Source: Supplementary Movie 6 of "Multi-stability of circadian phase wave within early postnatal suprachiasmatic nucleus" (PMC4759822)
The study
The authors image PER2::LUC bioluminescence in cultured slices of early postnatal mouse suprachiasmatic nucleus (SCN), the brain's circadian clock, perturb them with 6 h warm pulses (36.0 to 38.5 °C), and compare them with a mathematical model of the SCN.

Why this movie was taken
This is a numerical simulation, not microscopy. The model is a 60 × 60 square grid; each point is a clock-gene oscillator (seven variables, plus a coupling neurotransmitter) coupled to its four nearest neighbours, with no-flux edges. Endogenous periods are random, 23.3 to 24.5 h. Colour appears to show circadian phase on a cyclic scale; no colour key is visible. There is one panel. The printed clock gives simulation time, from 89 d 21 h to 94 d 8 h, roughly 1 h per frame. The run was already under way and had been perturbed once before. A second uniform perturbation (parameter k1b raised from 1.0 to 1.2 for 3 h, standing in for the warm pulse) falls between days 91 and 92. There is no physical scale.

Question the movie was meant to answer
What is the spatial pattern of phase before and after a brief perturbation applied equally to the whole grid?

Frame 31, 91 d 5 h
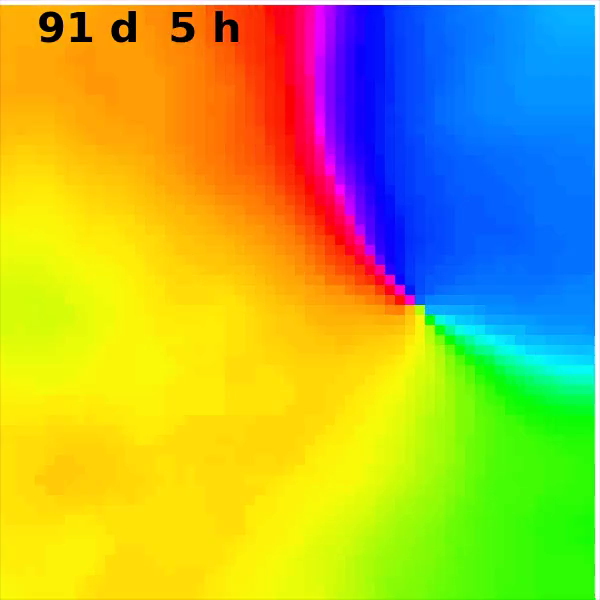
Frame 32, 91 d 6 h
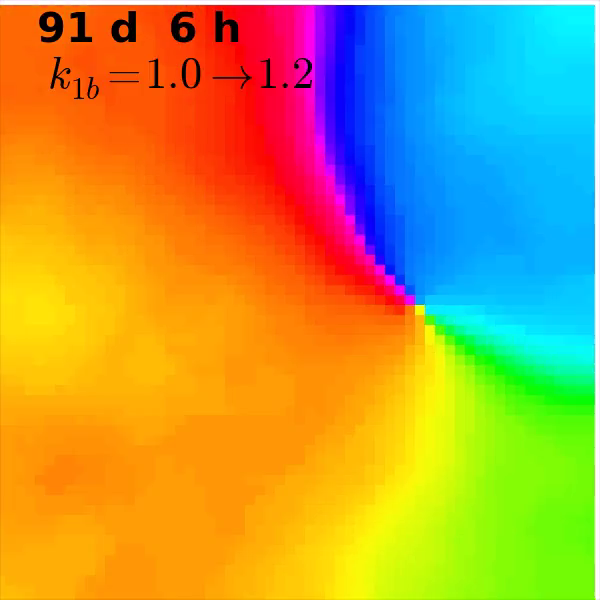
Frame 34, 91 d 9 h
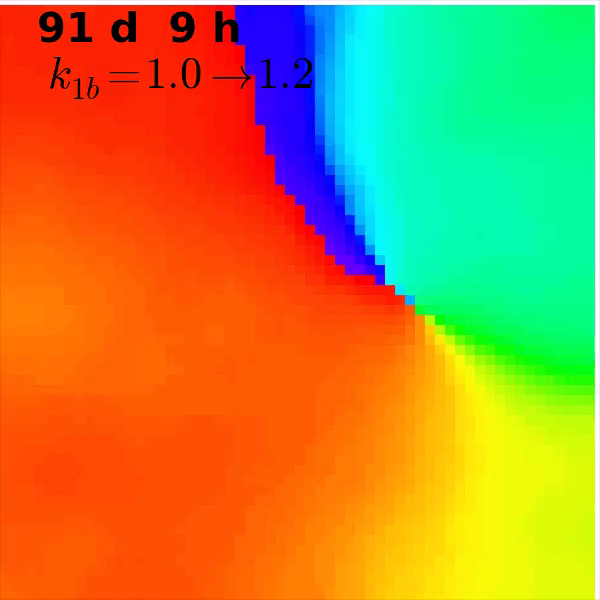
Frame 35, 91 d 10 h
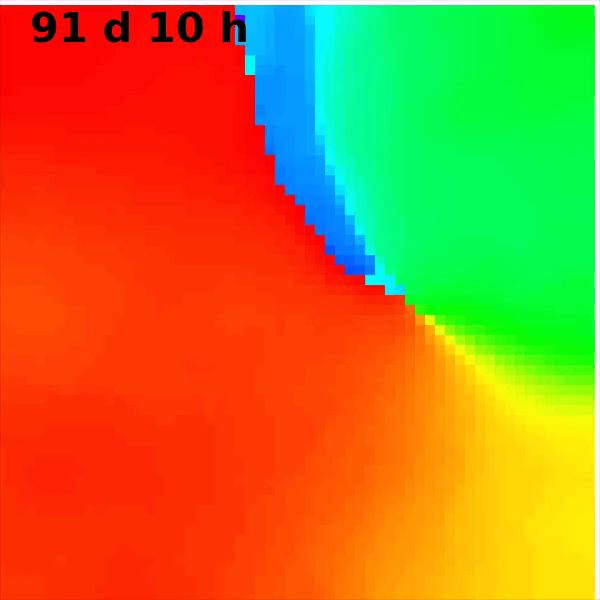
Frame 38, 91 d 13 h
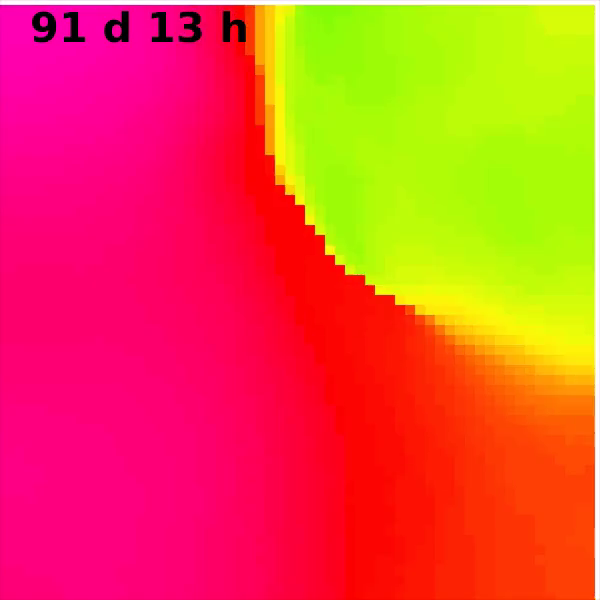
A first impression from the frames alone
The pulse inverts local phase order, so the wave through this tissue runs backwards afterwards. Seen in frames: before the pulse (90 d 5 h, 91 d 5 h), cells bordering the upper seam reach a given phase first and the interior follows. By 91 d 13 h the interior leads and cells at the break trail, and this reversed direction lasts to 94 d 8 h. Cells closest to the reference phase at onset were delayed most (about 5 h) and those farther from it least (about 2 h), so followers overtook leaders. Inference: over this range the phase transition curve has negative slope (later old phase gives earlier new phase), a stronger statement than a narrow range of new phases. It predicts that a uniform stimulus can reverse an SCN phase wave without any directional input.

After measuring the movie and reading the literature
One uniform pulse locally reverses a simulated clock wave
In one computer simulation of the brain's clock, a pulse given equally everywhere made cells that had been ahead fall behind their neighbours in about half of the grid cells where a wave direction could be measured, and the new order lasted to the end of the movie; why this happens was not settled.

The movie shows a simulated SCN sheet carrying a pinwheel, then a uniform 3 h pulse that removes it. The first reader saw that cells ahead beside the upper seam fell behind afterwards. That is seen: in the band next to the seam 180 of 180 cells had a reversed phase gradient from frame 40 to the end, against 0-1% before the pulse. The interior went from 1.9 h behind a seam cell to 2.1 h ahead. Delays rose from about 2 h to about 5 h toward the reference phase.

The title is too broad. About 769 of 1664 cells with a measurable gradient (46%) reversed; the lower-right sector kept its direction (4-8% of 433) and the flat interior is mixed. The sharp seam and fast strip in frames 32-38 look like interpolation between marker events (inference), but the later order does not.

The reader's check was a plot of new against old phase. It has a falling part: 149 of 149 cells at old phase 0.90-0.97 have negative slope. It is not single-valued: at the same starting phase, cells near the seam are delayed up to 1.6 h more. So phase alone does not set the shift.

The cause is untested at the published settings. The reader's refutation test was whether reversal needs coupling. I rebuilt the model from the printed equations. The printed parameters gave an 80.7 h period; after rescaling time, the published pulse produced no negative slope and no reversal above control at 6 of 6 onset phases. That result is against the single-cell explanation, or against my rebuild. A much stronger pulse gave type-0 resetting and reversed 6-34% of cells with coupling and 9-40% with coupling cut at onset, with 0-5% in controls. Single-cell resetting can therefore reverse order without coupling, but coupling was under-scaled and only one seed was run. I put type-0 resetting at 65% and coupling at 25%.

The nearest paper opened is the source. It states that the final planar wave moves almost opposite to the first, draws it in Fig. 5a, and plots this pulse's response curve in Fig. 5d, with a branch that looks steeper than -1. It discusses broadening and tightening, not inversion. No other movie was scored; the real slice in S1 looks similar by eye only. Verdict: a real local effect in one simulation, largely visible in the paper's own figure, with its mechanism inferred.

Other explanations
(1) Coupling causes or completes the reversal by pulling border cells toward neighbours across the steep seam. For: at equal old phase, cells near the seam are delayed up to 1.6 h more; my coupling-off test used the wrong pulse strength, under-scaled coupling and a starting state already shaped by coupling, so it does not exclude this. Against: with the strong pulse, reversal was at least as common without coupling. About 25% as main cause; likely as a modifier. (2) Display interpolation. For: seam and fast strip, frames 32-38. Against: order unchanged for about 2.5 further days, 180 of 180 band cells. About 5%. (3) Relaxation to a direction set by the period map. For: the result is a planar wave. Against: complete by the next passage, then constant; before the first pulse the wave on this grid ran the other way (Fig. 5a). About 5%.

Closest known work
Nearest opened paper: PMC4759822 (source; corrigendum PMC4860786 not opened). Same: this simulation, PRC plotted, opposite planar wave stated. Left as new: only the statement that this single pulse inverts local order in part of the grid (about 46% of measurable cells), and the position-dependent delay at equal phase. Not opened, seen as search openings: PMC5513448 (forskolin on Per2::luc Rat-1 cells, type-1 to type-0 transition; cultured cells, no wave order in what I saw), PMC8501123 (single-cell phase transition curves; no tissue wave in what I saw) (both), PMC3162606 (SCN phase waves measured and modelled; no pulse-induced reversal in the opening). Falling branches in type-0 resetting are textbook (from memory, a lead only).

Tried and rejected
Reproducing the published pulse: failed (80.7 h period as printed; after rescaling, type-1 and no reversal at 6 of 6 onset phases). A single phase transition curve for all cells: rejected, multi-valued plot. Display artefact as full cause: rejected, order lasts to frame 100. 'Only when coupled': not supported by the strong-pulse rebuild, but not excluded for the published model. Not run: reversal scoring in S1, S2 and S5; repeat with other random seeds; coupling scaled together with E.

